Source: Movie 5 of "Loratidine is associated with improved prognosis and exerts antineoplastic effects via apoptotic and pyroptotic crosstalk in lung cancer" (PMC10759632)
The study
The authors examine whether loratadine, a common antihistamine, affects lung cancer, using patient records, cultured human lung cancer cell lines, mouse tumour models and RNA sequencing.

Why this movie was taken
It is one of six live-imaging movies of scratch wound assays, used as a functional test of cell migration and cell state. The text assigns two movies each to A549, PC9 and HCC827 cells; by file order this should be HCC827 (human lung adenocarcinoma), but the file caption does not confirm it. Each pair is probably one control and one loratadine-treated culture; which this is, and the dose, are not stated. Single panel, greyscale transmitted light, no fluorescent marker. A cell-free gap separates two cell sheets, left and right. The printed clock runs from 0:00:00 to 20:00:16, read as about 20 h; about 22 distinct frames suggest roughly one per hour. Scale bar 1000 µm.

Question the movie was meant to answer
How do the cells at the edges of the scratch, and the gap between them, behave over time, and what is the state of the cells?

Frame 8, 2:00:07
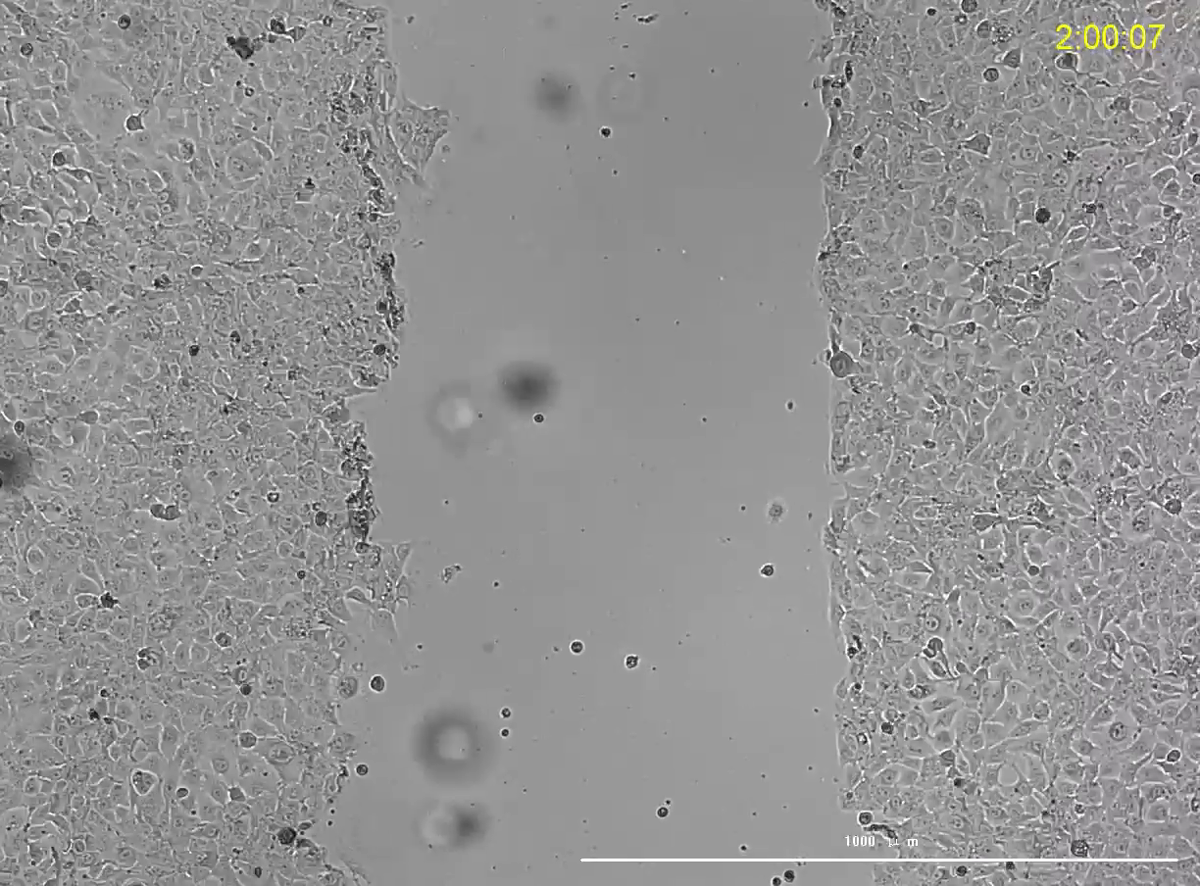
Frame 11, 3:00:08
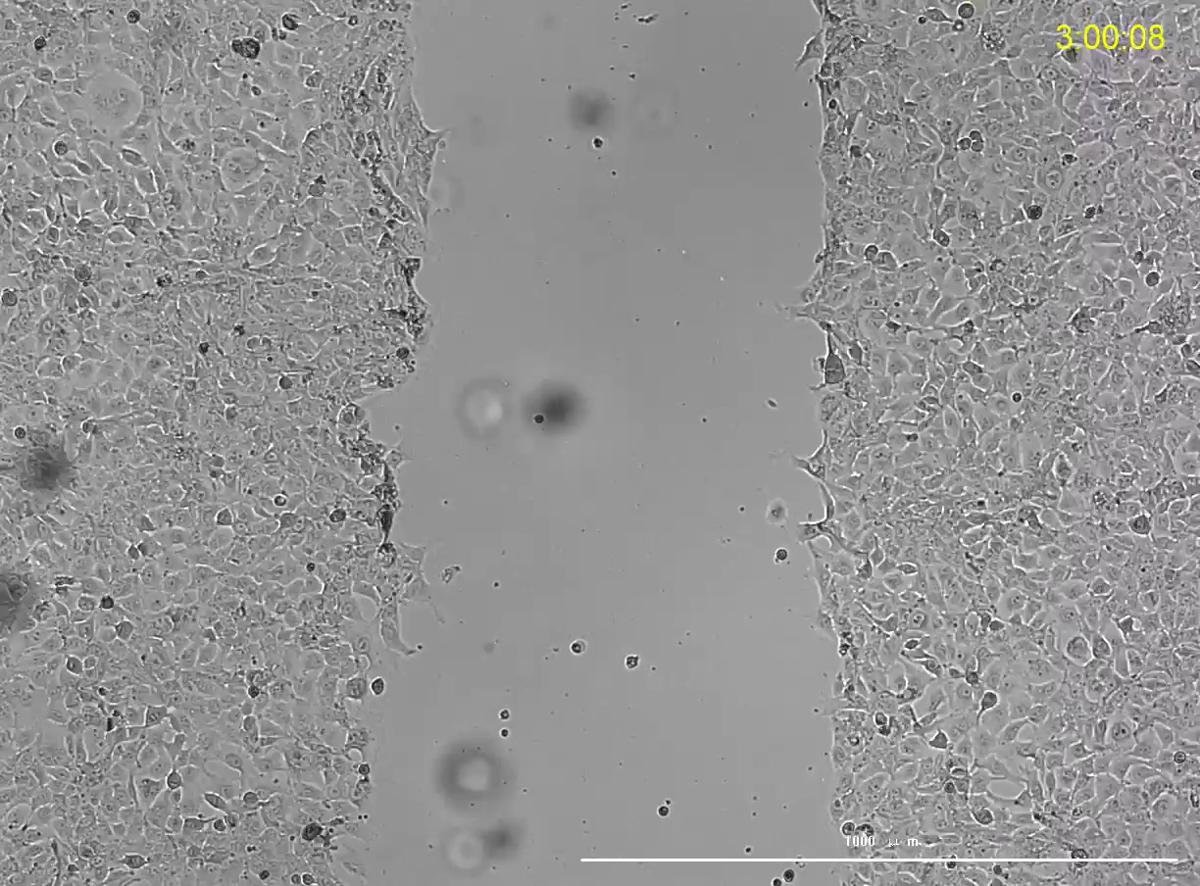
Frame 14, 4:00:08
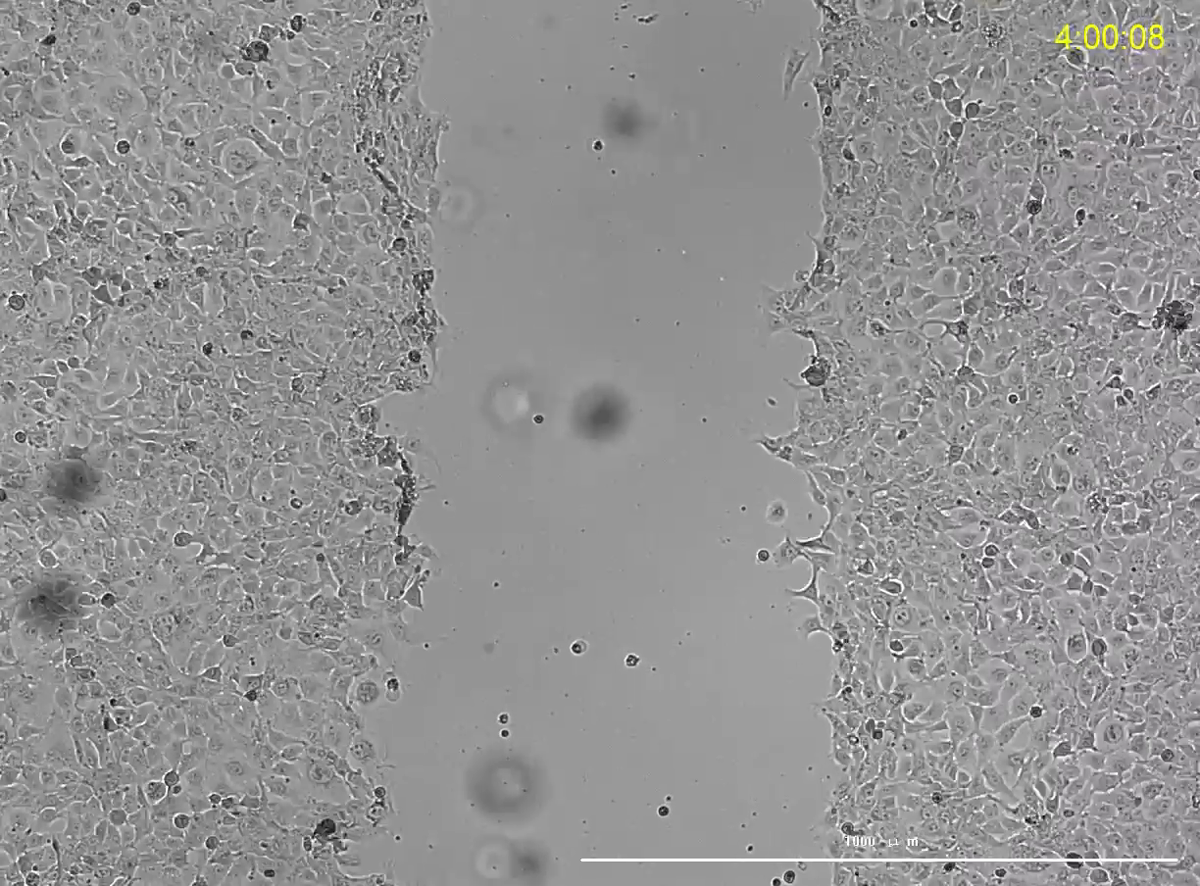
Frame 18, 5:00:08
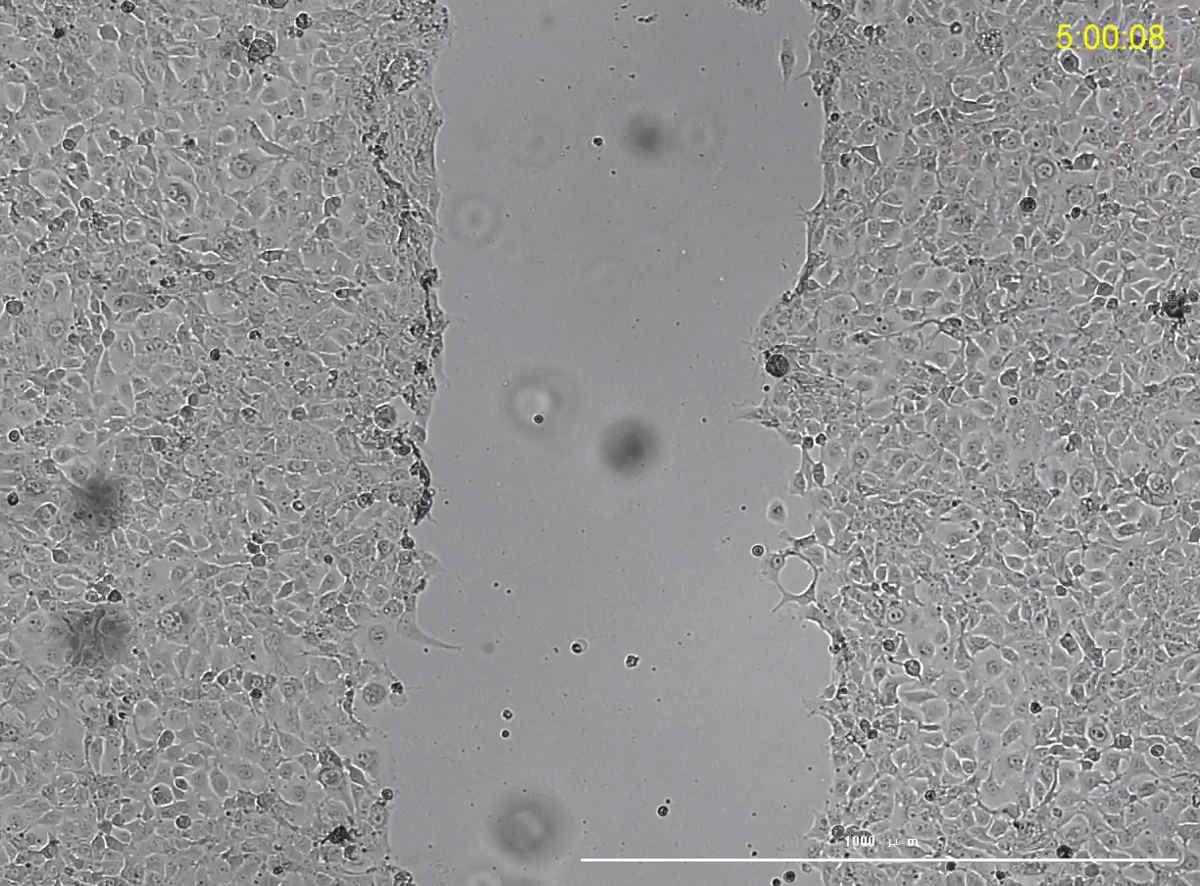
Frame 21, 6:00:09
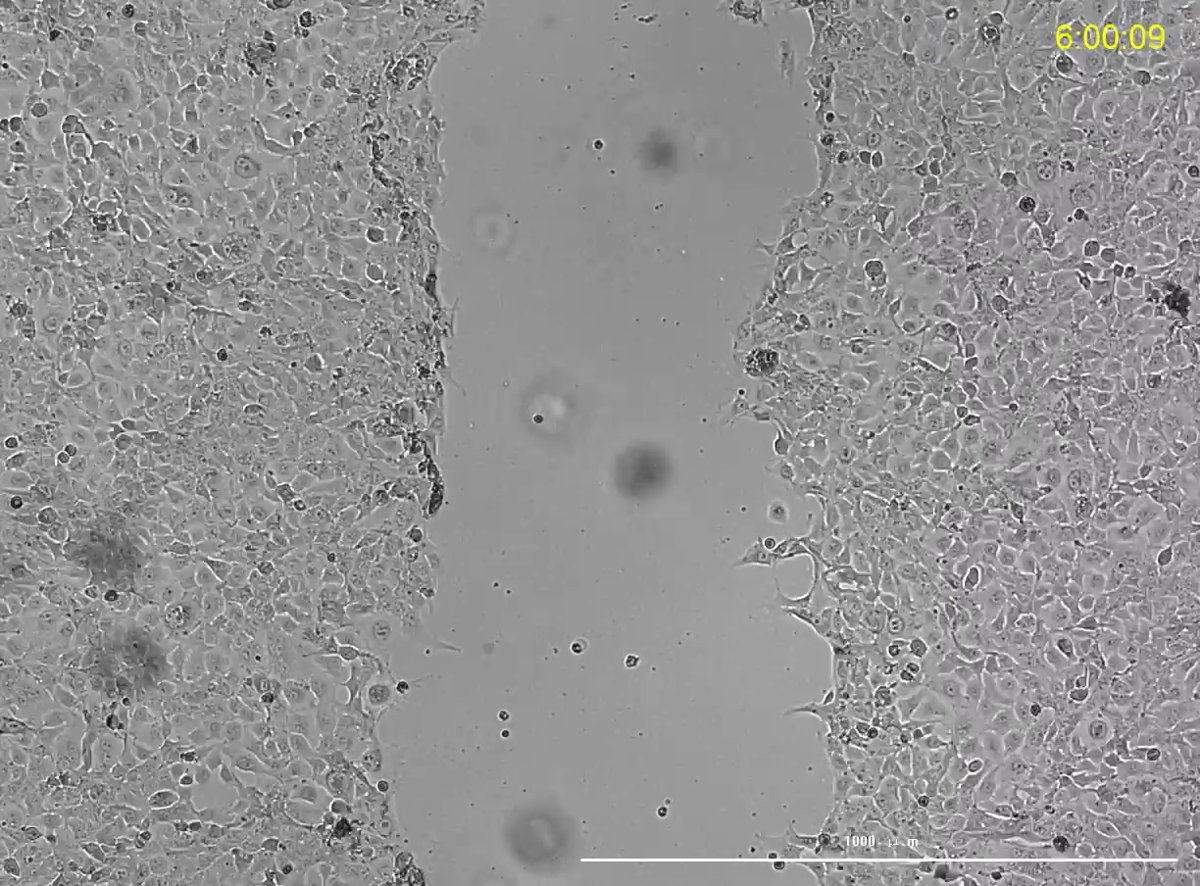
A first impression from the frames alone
Both sheets stall at the same level for most of the movie while cells above them close the gap. In the contact sheets the lower right margin lies in nearly the same place from about 4 h to 20 h, and the lower left margin shows little net gain from about 6 to 18 h. A recognisable large rounded cell and its dark remains stay almost fixed at the left edge from 4 to 20 h. The cells there look flat and attached, so death does not easily explain the stall. Two independent sheets stalling opposite each other suggests a local property of the gap, such as substrate or matrix damaged by the scratching tool. Alternatively, both edges may be pinned by concave contractile arcs. The mean closure rate hides this split between mobile and arrested stretches, and could make a culture look slow when only part of its edge has stopped.

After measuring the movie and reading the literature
Patchy scratch closure; lasting stalls do not face
In one probably untreated lung cancer culture the scratch closes unevenly, and a short piece of each edge barely moves for 16 hours, but over that time the edge facing each stalled piece moves forward by more than 100 micrometres.

The cause of the stalls cannot be tested here: there is one field, no molecular label and no second untreated well. One of my own tests, correlating the two edges, also proved too weak to detect stalls of the size seen (0 of 38 planted 45-row stalls, 1 of 36 planted 85-row stalls), and I no longer rely on it.

The movie shows two sheets of lung cancer cells, HCC827 by the text and probably untreated, closing a pipette-tip scratch over 20 hours. The first reader saw both sheets stop opposite each other in the lower third and proposed a damaged strip of dish.

The frame is stable, so edges can be compared hour by hour. Closure is uneven: from 4 to 20 h the upper gap narrows from 388 to 161 um, the lower gap from 459 to 293 um. Two long stalls are real. The left edge at rows 623-666 gains 20 um, and the right edge at rows 721-807 gains 17 um, against means of 90 and 109 um.

They are not a lasting facing pair. In 2 of 2 stalls the opposite edge advances over 100 um by 20 h: 113 um facing the left stall, 134 um facing the right. The second figure is helped by a late advance; it was 63 um at 16 h. In the first reader's favour, from 4 to 10 h both edges were slow over shared lower rows (540-599 and 656-709), although so much of both edges was slow then that this overlap is no more than chance. The left lower third as a whole advances as much as the rest of its side, and another stretch stalls at the upper left. Cells in both bays reach over the supposedly damaged floor. A strip of bad substrate is unlikely, about 8%; small separate patches remain possible.

The simplest reading is ordinary uneven advance, with leading stretches and lagging bays. Leaders are known to arise stochastically about 160 um apart along MDCK margins (PMC6110746), and concave edges to move differently from convex ones (PMC12527913). Concave arcs appear at both stalls, but edge shape did not consistently predict later advance. A left-bay cell breaks up by 15 h, too late to start that stall.

No clear facing pair appears in 0 of 5 other movies, of which only 2 advance enough to be informative; movie 1 shows a positive correlation in one interval. Fig 2J marks the control gap as last open in the lower field, without comment. The caution about mean closure rates is fair but familiar.

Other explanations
1) A strip of damaged substrate crossing the gap (first reader), about 8%. For: shared slow rows at 4-10 h. Against: the facing edge later advances over 100 um in 2 of 2 stalls; processes cross the floor in 2 of 2 bays. Separate small poor patches, or a patch that cells eventually cross, are not excluded. Needs matrix staining or an insert gap: cannot be run here.

2) Concave contractile arcs, about 35% as a contributor (overlaps with the best explanation). For: smooth bright concave arcs at the right stall (about 5-13 h) and left bay (about 14-19 h) in 2 of 2 bays. Against: local recession does not consistently predict later advance (10 tests, rho -0.42 to +0.30, sign varies). Needs actin and myosin labels: cannot be run.

3) Cell death or debris as a local brake, about 20% as a contributor on the left. For: one cell fragments there by 15 h. Against: the stall starts by 4 h, and the debris-lined left margin above still advances.

4) Drift or segmentation artefact, under 5% for the two long stalls.

5) Loratadine effect, about 5%. Movie 6 fits the M-LOR panel, with retracting, holed sheets, and movie 5 is the closing culture. Treatment is inferred, since the caption does not state it.

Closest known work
Nearest opened: PMC6110746 (passages). Leader cells emerge stochastically along an MDCK wound margin, about 162 um apart, tied to force transmission in the monolayer. Same: leading and lagging stretches on a 100 um scale without a substrate cue. Differs: MDCK, traction measured. Left as new here: only that two short bays in one HCC827 field stayed put for 16 h, which is descriptive.

PMC12527913 (passages): convex edges crawl, concave edges use purse-string-like movement. Same: concave bays beside crawling fronts. Differs: patterned or natural gaps with labels; the passages read describe movement, not a 16 h stall.

PMC10514857 (passages): sources of variability in scratch assays. Same caution about closure rates; differs in cells, and the passages read do not map stalls.

Abstracts only, not opened: PMC4208362, PMC10464081, PMC4309897.

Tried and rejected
Drift and repeated frames; three segmentation thresholds. Left/right correlation with a shift null: at first supported by one planted 200-row stall, but planted stalls at many positions show it is insensitive (200 rows 15 of 30, 150 rows 14 of 32, 85 rows 1 of 36, 45 rows 0 of 38), so it is no longer used as evidence. Over the lower third alone the correlation is negative in all 11 windows (-0.08 to -0.56), but neighbouring rows are not independent. Across all rows it is +0.20 for 0-4 h, +0.14 for 2-20 h and +0.23 for 4-14 h. Local recession: inconsistent. Gap width at 4 h: rho -0.17, rows not independent. Clock-matched frames replaced skipped-hour frames for other movies. Movie 3 at 36-52 h failed on the right edge and was dropped. Rows near 470-520 are disturbed by an out-of-focus sphere.

